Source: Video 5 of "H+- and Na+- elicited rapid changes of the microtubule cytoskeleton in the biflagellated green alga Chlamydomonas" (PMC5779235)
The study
The authors express the microtubule plus-end-binding protein EB1 fused to the bright fluorescent protein NeonGreen (EB1-NG), at about endogenous level, in live Chlamydomonas reinhardtii, and film it while changing acid, salt or light conditions. In untreated cells EB1-NG marks the growing plus ends of cortical microtubules as comets that set out from the basal body area.

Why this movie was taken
It belongs to the tests of longer acid exposure. Wild-type cells sat for 5 min in 10 mM acetic acid (HA), pH 3, and were then washed in a perfusion chamber with HEPES buffer containing 5 mM Na+. One cell is shown, in widefield fluorescence with inverted contrast (dark = EB1-NG signal). The printed clock, apparently min:s after the wash, runs from 01:00 to 02:39; recording was 1 frame per second under continuous illumination. Scale bar probably 5 µm, as in the matching figure.

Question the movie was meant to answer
What do the EB1-NG pattern and the microtubules do in a cell after the acid is replaced by Na+ buffer?

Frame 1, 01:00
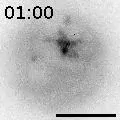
This is a single *Chlamydomonas* cell, whose cortical microtubules start near the basal bodies at the flagellar end and run beneath the plasma membrane toward the rear, helping to organise and shape the cell. EB1 recognises the newly added, GTP-like tubulin at growing plus ends, so EB1-NG normally forms comets that leave the basal body area and travel along the cortex. EB1-NG therefore reports growth; stable or shrinking microtubules can go unseen.

Acetic acid crosses the membrane in its uncharged form and releases protons inside, acidifying the cytoplasm. From other work, acid shock also triggers calcium entry and flagellar shedding [PMC5068960], and cytoplasmic microtubules normally depolymerise after it and return within 10-20 min [PMC10561824]. The wash tests whether growth resumes once the acid is replaced by Na+ buffer.

One minute after the wash, EB1-NG is concentrated at the anterior, probably around the basal bodies, with short, blurred arms spreading from it. This hub lies well inside a nearly round outline, about 1.7 µm from its centre and not at its edge, so the cell is probably seen obliquely from its anterior end, with the true rear curving away from focus. The rest of the visible cortex holds mostly diffuse signal, probably unbound EB1-NG plus some autofluorescence, with a few faint spots and no clear comets, so long-range growth appears sparse. The arms could be microtubules beginning to regrow or EB1-NG retained on short remnants; one frame, with out-of-focus widefield blur, cannot tell which, nor whether older microtubules survive.

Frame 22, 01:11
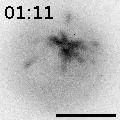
Microtubules are probably growing outward again from the basal body area. The EB1-NG cluster there spreads into a broader star: one lateral arm thickens and its dense part pushes outward by roughly 0.7 µm, while others lengthen toward the rear by up to about 1 µm. A faint patch also appears beyond the arm on the opposite side from about 01:07. Because the arms advance in several directions while the faint spot in front of the cluster stays put, drift of the whole cell is unlikely. This favours regrowth over EB1-NG simply held on short remnants, although lattice binding or a focus change could add to the thickening.

One faint spot noted earlier now looks like a growing plus end: it becomes a streak and moves about 0.7 µm away from the anterior along its own axis, roughly 4 µm/min if the bar is 5 µm. Its axis points back roughly toward the basal body area, so it may be the far end of a microtubule that started there. It began well away from the cluster, so that microtubule may have survived the acid or begun regrowing before 01:00. The outer part of the visible cortex still lacks other clear comets, so few growing ends have reached it yet.

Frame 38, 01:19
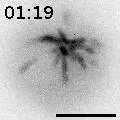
Microtubules keep regrowing from the basal body area, now as an aster of distinct rays. The ray running straight to the rear extends by about 0.9-1 µm in 8 s, near 7 µm/min, while the dense ends of the lateral and oblique rays advance less. The rearward ray is about as fast as the comets of an untreated cell in the same study (roughly 5.5-6.5 µm/min), so polymerisation itself seems to have recovered near-normal speed on this route, with enough usable tubulin. The tips move outward progressively and in different directions, which strengthens the case for plus-end growth over EB1-NG held on static remnants. A slight focus change may contribute to the sharper outlines.

EB1-NG marks much of each ray rather than only a compact comet at its end. Several plus ends may be following one another along a bundle, or EB1-NG may be lingering on newly built lattice; widefield blur cannot separate these. The isolated streak behaves similarly: its outer end advances about 0.5 µm while its inner end hardly moves, so it lengthens instead of travelling as a compact comet.

A compact, dense spot stands out again on the rearward side of the hub, where EB1-NG was also densest at 01:00, possibly a basal-body-associated site where many young plus ends gather. Rays have yet to reach the cell margin on the rearward side.

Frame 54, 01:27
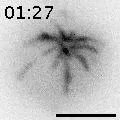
Regrowth is now both lengthening existing rays and starting new ones. From about 01:22, two faint rays leave the hub on the side of the isolated streak: an oblique one that reaches roughly 1.9 µm, and a shorter one beside the posterior ray that reaches about 1.4 µm. They probably reflect new plus ends leaving the basal body area, although a microtubule tilting into focus could look similar.

The posterior ray advances about 0.9-1 µm, still near 7 µm/min. EB1-NG thins next to the hub while its dense part shifts outward, as expected if EB1 leaves older lattice as GTP is hydrolysed and follows the growing end. This weakens the idea of persistent binding along static remnants, but the signal stays about 2 µm long, enough to include several staggered tips or slow release of EB1-NG from new lattice. The arms opposite the new rays resolve into separate curved rays, probably following the cortex.

The compact hub spot persists, consistent with continuing microtubule initiation there. The isolated streak's outer end keeps advancing while its inner end stays put, so it stretches to about 2 µm and fades along its length.

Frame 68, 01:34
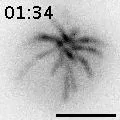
Microtubules keep growing from the anterior, and the basal body area is releasing further plus ends. The compact hub spot elongates and moves about 0.4-0.5 µm away from the anterior, so my earlier reading of it as a fixed initiation site now looks less likely; it is probably a comet or cluster of young plus ends leaving. From about 01:31 another dense spot separates beside the hub, at the base of a lateral arm, consistent with repeated initiation.

The posterior ray splits into two diverging rays, directly supporting the idea that its long signal held more than one plus end. Its longer tip advances about 0.5-0.6 µm, near 5 µm/min as seen, and is now only about 1 µm from the visible cell margin; allowing for the cell surface curving away there, its true growth is probably little slower than before. The neighbouring oblique and newer rays gain up to 0.6-0.7 µm. A ray pointing past the hub gains a similar length, too fast for a regrowing flagellum (typically well under 1 µm/min in other work). It is probably another cortical microtubule running down the opposite side of an anterior end tilted toward the viewer.

The isolated streak also keeps growing, by about 0.3 µm as seen, but fades as it approaches the margin, where it probably curves out of focus.

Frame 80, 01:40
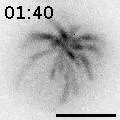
The regrowing microtubules keep extending along the cortex, and on some routes EB1-NG now gathers toward the outer end. In 6 s the two posterior tips, their oblique neighbours and the isolated streak each gain roughly 0.2-0.5 µm, about 2-5 µm/min as seen. The posterior tips and the streak have nearly reached the visible margin, so part of this apparent slowing is the surface curving away from view. The short ray beside the posterior pair is now densest at its outer end, and a faint new spot lies between them, probably another plus end following from the basal bodies. Even so, EB1-NG still marks long streaks here, unlike the compact, separate comets of an untreated cell. The streak curves rearward, as a microtubule guided by the cell surface would.

The compact hub spot moves only about 0.2 µm, so my reading of it as a departing comet is less secure: it may be a slow plus end or a site where successive young ends overlap. The neighbouring spot at the base of the lateral arm spreads and weakens while that arm's dense part shifts outward, consistent with its plus ends dispersing along the arm.

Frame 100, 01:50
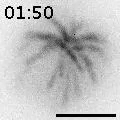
The basal body area keeps sending out new plus ends while the longest rays reach the edge of the visible cell surface and fade. The hub spot draws out into a ray: its dense part stays almost where it was, a faint leading end reaches roughly 1 µm beyond it, and EB1-NG fills the gap back to the hub. Plus ends are therefore probably leaving past a region where several young ends overlap or pause. From about 01:43, fresh signal also leaves the hub along the oblique ray on the side of the isolated streak, probably a second microtubule using the same route.

Younger tips near the midline gain 0.6-0.8 µm, about 4-5 µm/min, but the two far posterior tips advance only about 0.2 µm and dim. They sit close to the cell margin, where a cortical microtubule bends away from the viewer and out of focus, so this need not mean that growth stopped. The isolated streak stays visible until about 01:43, then nearly vanishes at a similar place. Its end probably curved out of focus, paused or began shrinking; EB1-NG cannot show which. Some general dimming may be photobleaching, which cannot by itself explain why tips differ in movement.

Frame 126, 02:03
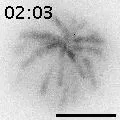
The basal body area keeps sending out plus ends, and successive ones now seem to follow the same routes. Along the ray drawn out from the hub spot, a leading end advances roughly 0.7 µm and dims, and by about 02:01 a paler gap separates it from the dense segment nearer the hub. That segment has kept its place since about 01:40, so it is probably a paused end or a place where several microtubules overlap, not a comet following the leader. New segments also appear at the base of the oblique ray on the opposite side and of a lateral arm; the one on the oblique ray moves outward, as a following plus end would.

The two clearest younger rays toward the rear each gain about 0.7-0.8 µm (roughly 3.5 µm/min). The one farther from the midline becomes a detached comet with an almost empty track behind it, as expected if EB1-NG leaves ageing lattice. The midline one instead lengthens and holds EB1-NG for about 2 µm behind its tip, so staggered ends or lingering lattice binding remain possible there. The hub centre meanwhile pales, so its earlier density was probably crowded young ends rather than a permanent store. The far posterior ends stay near the visible margin and fade; curvature out of focus, pausing and catastrophe all remain possible.

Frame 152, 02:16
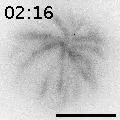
The array is still expanding, but EB1-NG-marked growth is slower and less uniform than before. The midline plus end advances about 0.5 µm toward the rear in 13 s, near 2.5 µm/min even after allowing for the curving surface, well below the 5.5-6.5 µm/min of comets in an untreated cell. Its neighbour gains roughly 0.3 µm while dimming. Curvature out of focus may hide part of the neighbour's growth, and bleaching can explain dimming but not slower movement. Tubulin or EB1 may be becoming limiting; continuous illumination is another candidate, because in compressed cells of the same study comets weaken under steady light and return after darkness.

The basal body area is still active: a dense spot reappears at the hub by about 02:14, and by 02:16 a faint track joins it to the midline comet. New plus ends may be entering that route, or EB1-NG may be spreading back along the microtubule shaft. On the oblique ray on the opposite side from the hub-spot ray, the dense part shifts outward along the curve.

The dense segment on the hub-spot ray hardly moves, then broadens by 02:16 as a second curved track becomes visible beside it, which fits several microtubules overlapping at this point.

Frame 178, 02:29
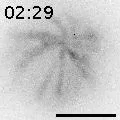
The recovering cell now shows slow outward growth on only a few routes, and EB1-NG at the growing ends is giving way to pale, longer streaks. The midline microtubule end advances about 0.4 µm in 13 s, near 2 µm/min, and loses some of its density at the tip while its shaft stays marked. Its neighbour barely extends, and its end becomes about half as distinct as at 02:16. Bleaching alone would dim tip and shaft together, so EB1-NG is probably becoming less concentrated at plus ends, either because slower growth leaves a shorter GTP-like cap or because EB1-NG now binds more along the lattice. Steady illumination could be the cause: in compressed cells of the same study, comets dissolve into lines along whole microtubules within about a minute of light.

The hub spot is dense until about 02:18, then pales as the segment about 1 µm along the hub-spot ray darkens by 02:22, perhaps because young plus ends left the hub along that route. The segment still keeps its place, which favours several microtubules passing or pausing there over one advancing tip; the ray's outer end does not visibly advance.

On the opposite side, EB1-NG spreads between the bases of the oblique and lateral rays from about 02:22, perhaps as staggered ends diverge or tilt out of focus. The other side's lateral rays fade, which alone does not show depolymerisation.

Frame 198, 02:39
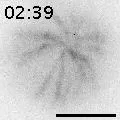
The cell keeps its basal-body-centred array, but EB1-NG now marks the midline microtubule almost evenly instead of capping its end. From the tip to about 2 µm back its signal is nearly uniform, where the end was clearly densest at 02:16. The end gains only about 0.2-0.3 µm, near 1.5-2 µm/min, much as before once the curving surface is allowed for, and its neighbour hardly advances. This fits slow growth with EB1-NG spread along the lattice, although staggered ends on one route could look alike.

Near the hub, ends that overlapped are separating. The EB1-NG spread between the oblique and lateral rays resolves by about 02:34 into two curved rays with a pale gap. By 02:39 each has a denser segment, and a track joins the lateral one to the hub, which favours several ends diverging along neighbouring routes. On the other side, the lateral signal shifts outward by about 0.5 µm and a second ray shows more clearly beside it from about 02:32, so the fading I noted there was not lasting loss, although refocusing could contribute. The dense hub-spot segment stays put while signal extends beyond it.

Overall, after the wash this cell rebuilt a basal-body-centred array of EB1-NG-marked microtubules within 100 s. Slow ends and few compact comets suggest that normal growth is not re-established, but the acid and the continuous light cannot be told apart as causes, and the true rear is probably out of view.

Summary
The basal body area nucleates cortical microtubules, which grow beneath the plasma membrane toward the rear. EB1-NG binds their growing plus ends, so it reports growth rather than all polymer. The cell is probably seen obliquely from its anterior end, so its true rear is mostly out of view.

At 01:00 EB1-NG is concentrated at the anterior with short arms, and long-range growth is sparse. By 01:11-01:19 the arms extend as an aster; the posterior ray keeps growing at about 7 µm/min to 01:31, similar to comets in an untreated cell (5.5-6.5 µm/min). New rays appear at 01:22-01:27, and the posterior ray splits by 01:34. Around 01:40-01:50 the longest ends reach the visible margin and fade, while fresh signal leaves the hub along existing routes. By 02:03 one younger ray is a detached comet with a pale track, but most EB1-NG still lies in long streaks. The midline end slows from about 4 to about 2 µm/min by 02:16 and stays slow. By 02:29-02:39 its dense tip has flattened into a nearly even line. Whole-cell signal rises slightly until about 01:27 and then falls, probably partly from photobleaching.

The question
After Na+ buffer replaces the acid, this cell resumes microtubule growth from the basal body area, and EB1-NG changes from an anterior cluster to long rays. Only a few ends become comet-like, and later they flatten again. The movie answers the question partly. Outward tip movement between 01:00 and 01:40 shows regrowth clearly, at first near normal speed; 01:50-02:39 shows continued but slower growth. It does not show the state before or during acid, the first minute after the wash, the true rear, or microtubules without EB1-NG. It therefore cannot show how much polymer acid removed, whether Na+ itself was needed, or whether recovery became complete. There is also no cell recovering in dim or intermittent light, so late slowing cannot be assigned to the acid. It is a single cell.

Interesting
1. Plus-end growth slows and dense tips give way to even lines after about 02:03. Continuous light is a strong candidate: in compressed, untreated cells of the same study comets dissolve into lines along microtubules within about a minute of light and return after darkness, and *tub2* cells filmed after the same wash change from comets to rays too. Falling tubulin, falling EB1 or incomplete pH recovery could also contribute. I am fairly sure of the slowing, which remains after allowing for surface curvature, and unsure of the cause. Repeating the wash with sparse or interrupted illumination would test this.

2. One streak grew from a spot already separate from the hub at 01:00, and was visible until about 01:43. Its axis points back roughly toward the basal bodies, so it is probably the far end of a surviving microtubule or an earlier regrower; nucleation elsewhere is less likely but not excluded. Its inner end hardly moved while it stretched to about 2 µm, so EB1-NG may linger on new lattice after acid. I am fairly sure of its growth, unsure of its origin. Imaging labelled tubulin through acid and wash would distinguish these.

3. Successive EB1-NG segments follow the same routes, and one about 1 µm from the hub keeps its place from about 01:40 to the end while signal passes beyond it. Microtubules may grow along bundles, such as the stable, acetylated rootlet microtubules attached to the basal bodies [PMC4888484], and pause or overlap there. I am confident that the segment stays in place, much less so of the cause. Imaging with an acetylated-tubulin or rootlet marker, or electron tomography, would test this.

